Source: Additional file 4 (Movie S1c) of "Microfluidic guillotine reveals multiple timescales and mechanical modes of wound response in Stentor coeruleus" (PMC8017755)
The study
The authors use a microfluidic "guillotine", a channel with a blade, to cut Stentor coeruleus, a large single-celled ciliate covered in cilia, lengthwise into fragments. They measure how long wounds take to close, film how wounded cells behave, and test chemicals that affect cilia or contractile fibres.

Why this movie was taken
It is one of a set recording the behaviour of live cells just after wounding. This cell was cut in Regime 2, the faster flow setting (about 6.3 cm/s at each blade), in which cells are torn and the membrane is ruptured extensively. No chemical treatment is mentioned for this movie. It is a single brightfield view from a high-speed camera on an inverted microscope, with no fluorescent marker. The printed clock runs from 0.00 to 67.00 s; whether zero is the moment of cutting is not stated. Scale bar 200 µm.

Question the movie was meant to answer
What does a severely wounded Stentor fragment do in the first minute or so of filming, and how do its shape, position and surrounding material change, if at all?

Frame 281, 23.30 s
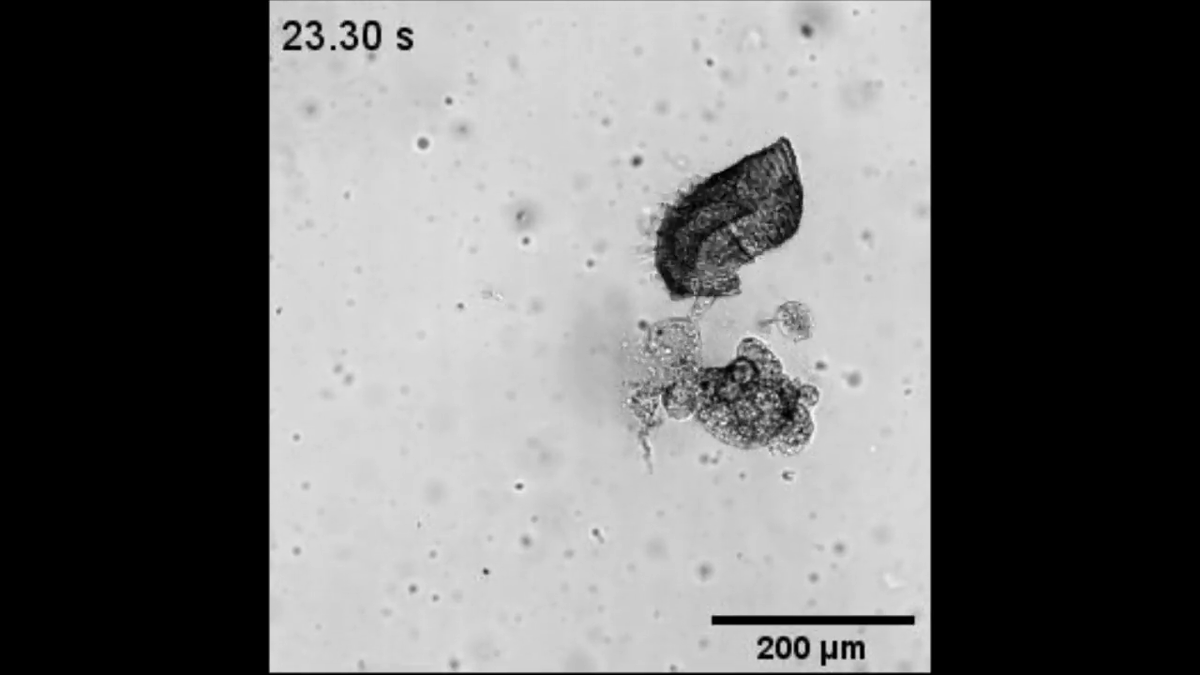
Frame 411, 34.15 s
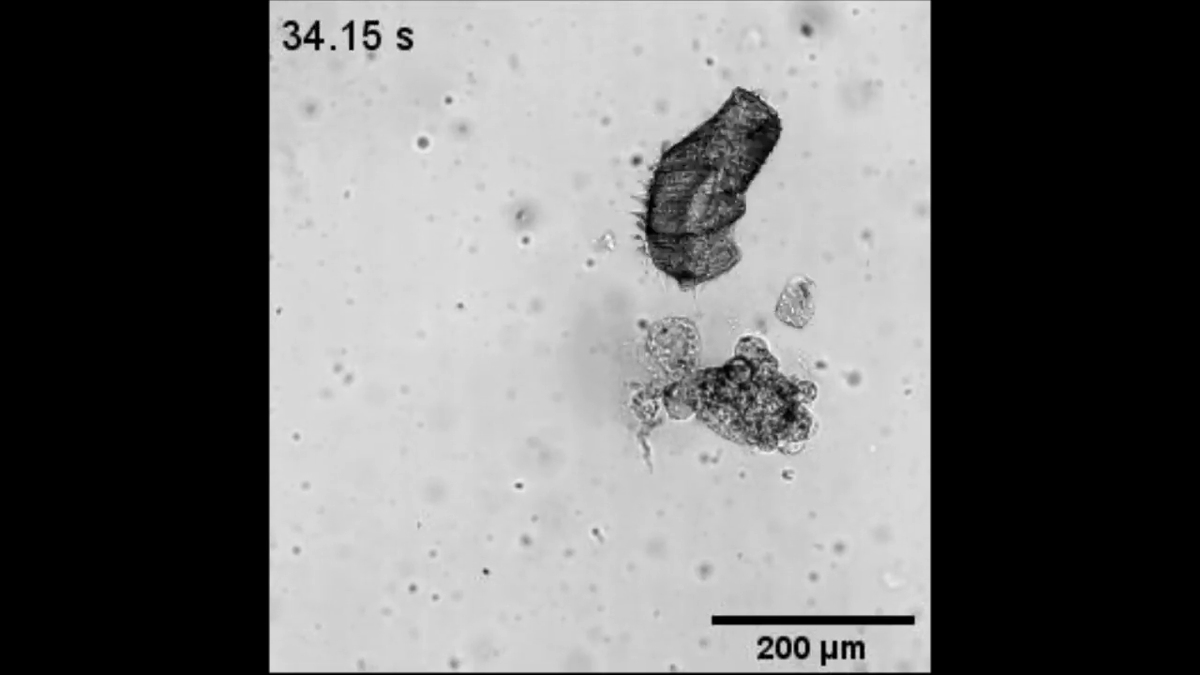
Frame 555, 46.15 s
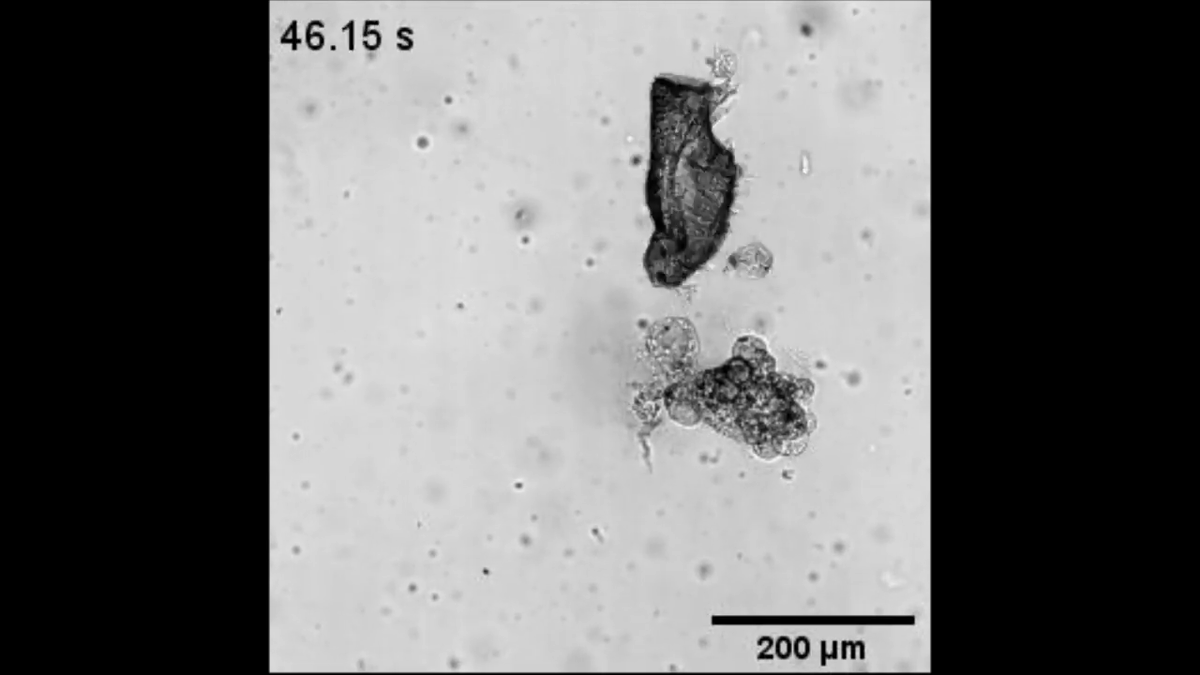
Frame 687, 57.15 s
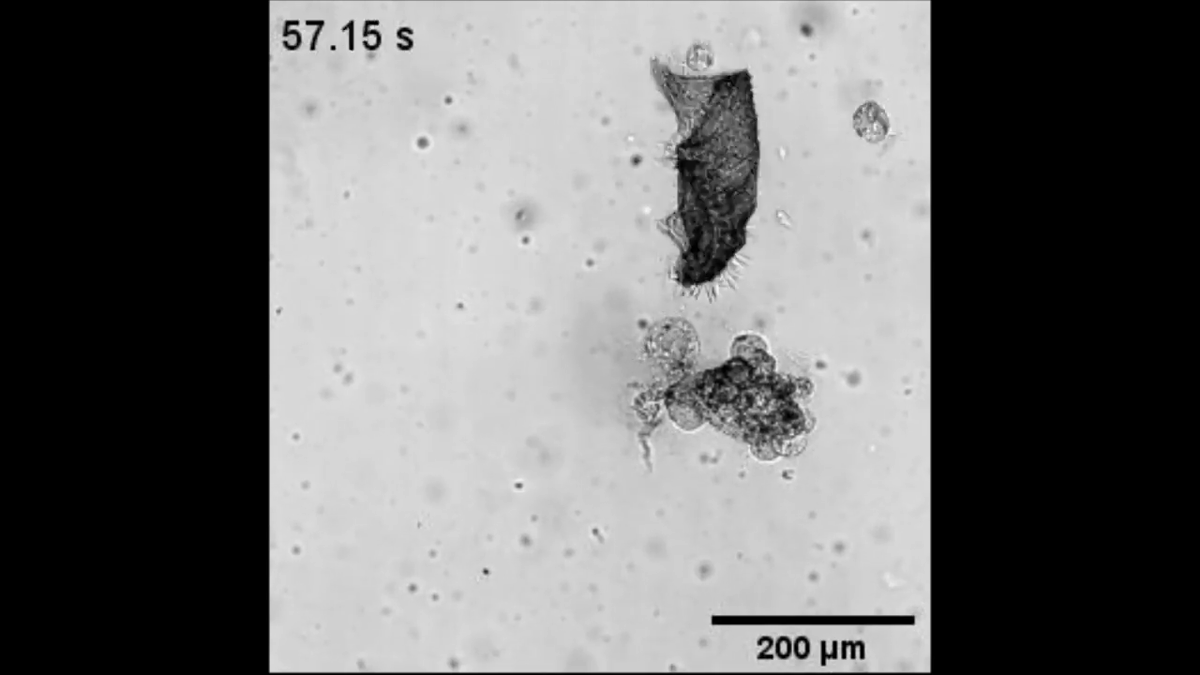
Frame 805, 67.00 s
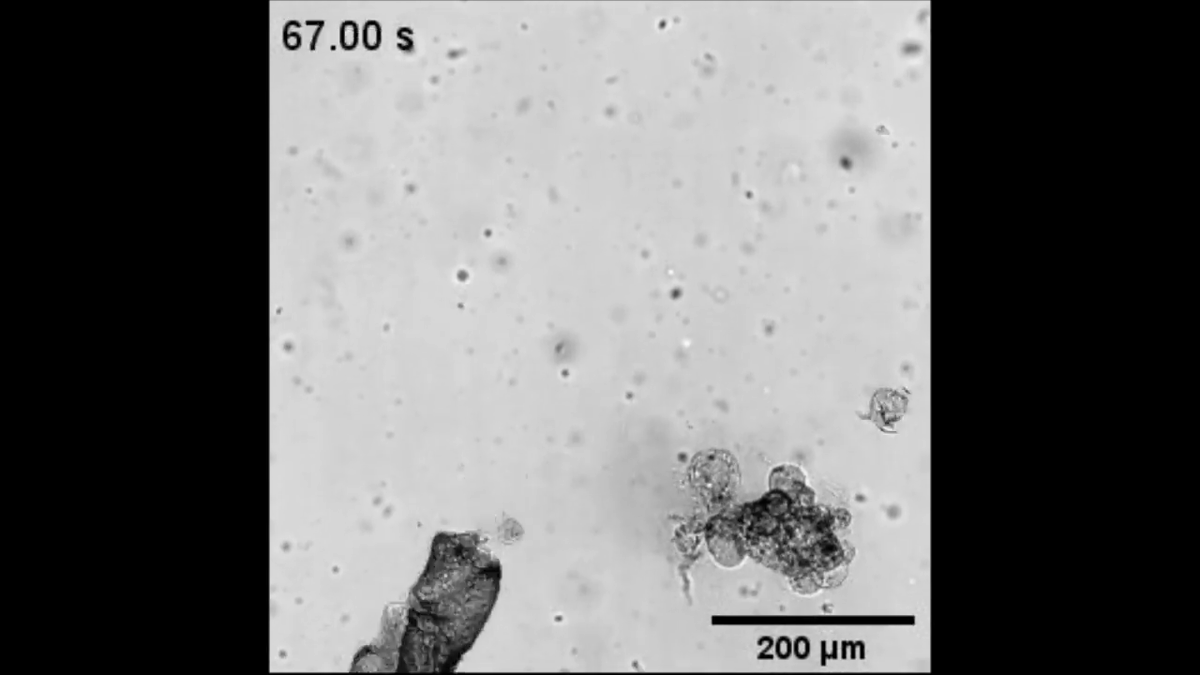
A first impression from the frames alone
Flow past the body may already run from near end to far end before release, so thrust could point toward the sac while it spins. From about 46 to 51 s the tag, lying beside the near end, travels along the body's flank to beyond the far end (about 100 µm between 47.8 and 49.65 s). If the body's cilia carry it, they drive water toward the far end and thrust points toward the sac. The body does later swim with that near end leading. The switch in thrust would then precede release by more than 10 s, and the constant gap to the sac could be hovering or obstruction by spilled material, not a taut leash. The tag is ciliated and may instead have swum, so this is inference.

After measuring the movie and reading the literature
Wounded Stentor's cilia may push before it leaves
In one torn Stentor spinning beside its spilled contents, loose scraps suggest water already streams along it away from the spill about ten seconds before it swims off, so it may be driving towards the spill rather than tugging on a tight thread, but clean tracer beads were not there to prove it.

This rests on one cell in one movie. The decisive tests, tracer beads and a force measurement, cannot be run on it, and one tracer segment came out against the claim.

A torn Stentor lies against a sac of its spilled contents, spins beside it for some 40 s and swims off. The paper calls this twisting, likens it to rotokinesis, and draws the cell moving away from the spill with its oral end leading (Fig 5D). The first reader asked whether the cilia already drove the body towards the sac while it looked leashed.

The observation holds. The tag travels 99 µm along the flank between 47.8 and 49.65 s, slips back 40 µm, and passes the far end by 52 s. It is ciliated, so it cannot settle the matter.

A loose rod beside the same flank is a better, still imperfect, witness. From 52.3 to 57.3 s it circles clockwise by about 300 degrees or more, rising close to the body and sinking outside it. That is the sense expected if water runs from near end to far end. But the rise is only four steps, one of them a jump as the body swings by. The rod segment just before, 45-52 s, also turns clockwise yet ends 52 µm lower and does not rise near the body. So turning agrees in two of two segments and rising in one of two. Left-flank debris rose slowly at 31-39 s and stalled; at 11-16 s debris had run the opposite way, perhaps in a local feeding current.

The spilled vesicle facing the body gives a weak mechanical hint. It crept about 3 µm away from the body during spinning, and after departure its facing half came back 2-3 µm while its neck stayed put. Release from a pulling thread should do the reverse, but rounding or swelling could mimic it. The strand is thin, wavering and not clearly taut.

The body leaves with the near end leading at about 107 µm/s, contrary to the cartoon. It had backed off the sac at 20-27 s, and what holds the 30 µm gap is unknown.

Seen: object paths, vesicle shift, leading end. Untested: passivity, thrust, cause of any switch. Other movies cannot test it. Stentor vortices and reversible beating are known, as is Paramecium's backward-then-forward response. I put pre-release near-to-far flow at 75%, thrust towards the sac at 60%, true reversal at 45%.

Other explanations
1. Tag swam by itself: it is visibly ciliated and moved in fits; the rod's same-sense loop counts against it as the whole story. 20%.
2. The spinning body sweeps and strikes objects (one turn about 1 s): the largest upward steps of both tag and rod occur as the flank swings by; the 20-step outer limb of the rod loop is not explained by this. 25%.
3. Taut leash, thrust away from the sac until the thread snaps (drawn in the paper's Fig 5D): a strand persists and early motion was away; against are vesicle displacement and recovery and the near end leading. 25%.
4. Vesicle shift is relaxation then swelling, not load: the shift is graded towards its facing side, which fits either. 45% for that measurement.
5. Stage or thermal flow: stage still at 45-57 s and flow has opposite limbs within 100 µm. Below 3%.
6. Early opposite flow is local membranellar current, so no reversal: 40%.
Rivals overlap and do not sum to 100%.

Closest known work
Nearest, PMC7017328 (opened, passages): bead flow around regenerating Stentor; double vortex in regenerated and control cells, intermittent body cilia able to make large-scale flows, and membranelle beat that can reverse. Same kind of flow and switching; differs in adhered cells hours after shedding the oral band.
PMC8017755 (source, opened): same cell and behaviour, need for beating cilia; no flow, and a cartoon of thrust away from the spill.
PMC8208649 (opened, passages): Paramecium avoiding reaction, backward, turn, forward, by ciliary reorientation; different ciliate, no wound or tether.
PMC4052044 (search abstract only): Paramecium long backward swimming from a dead end.
Left as new: flow direction around a freshly torn Stentor during twisting, in one cell.

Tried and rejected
Automatic linking: lost objects near cilia. Bulk flow mapping: dust is stuck. Tag alone as tracer: rejected, ciliated and reverses once. Dating the switch from debris at 24-28 s: drift does not discriminate. Earlier wording of the vesicle rebound as 4 µm narrowed to 2-3 µm after sub-box tests with two templates. Suspected identity swap of the rod at 633-635: one rod visible in each frame, not supported. Repetition in MOESM5, MOESM3, MOESM15: no suitable scene.

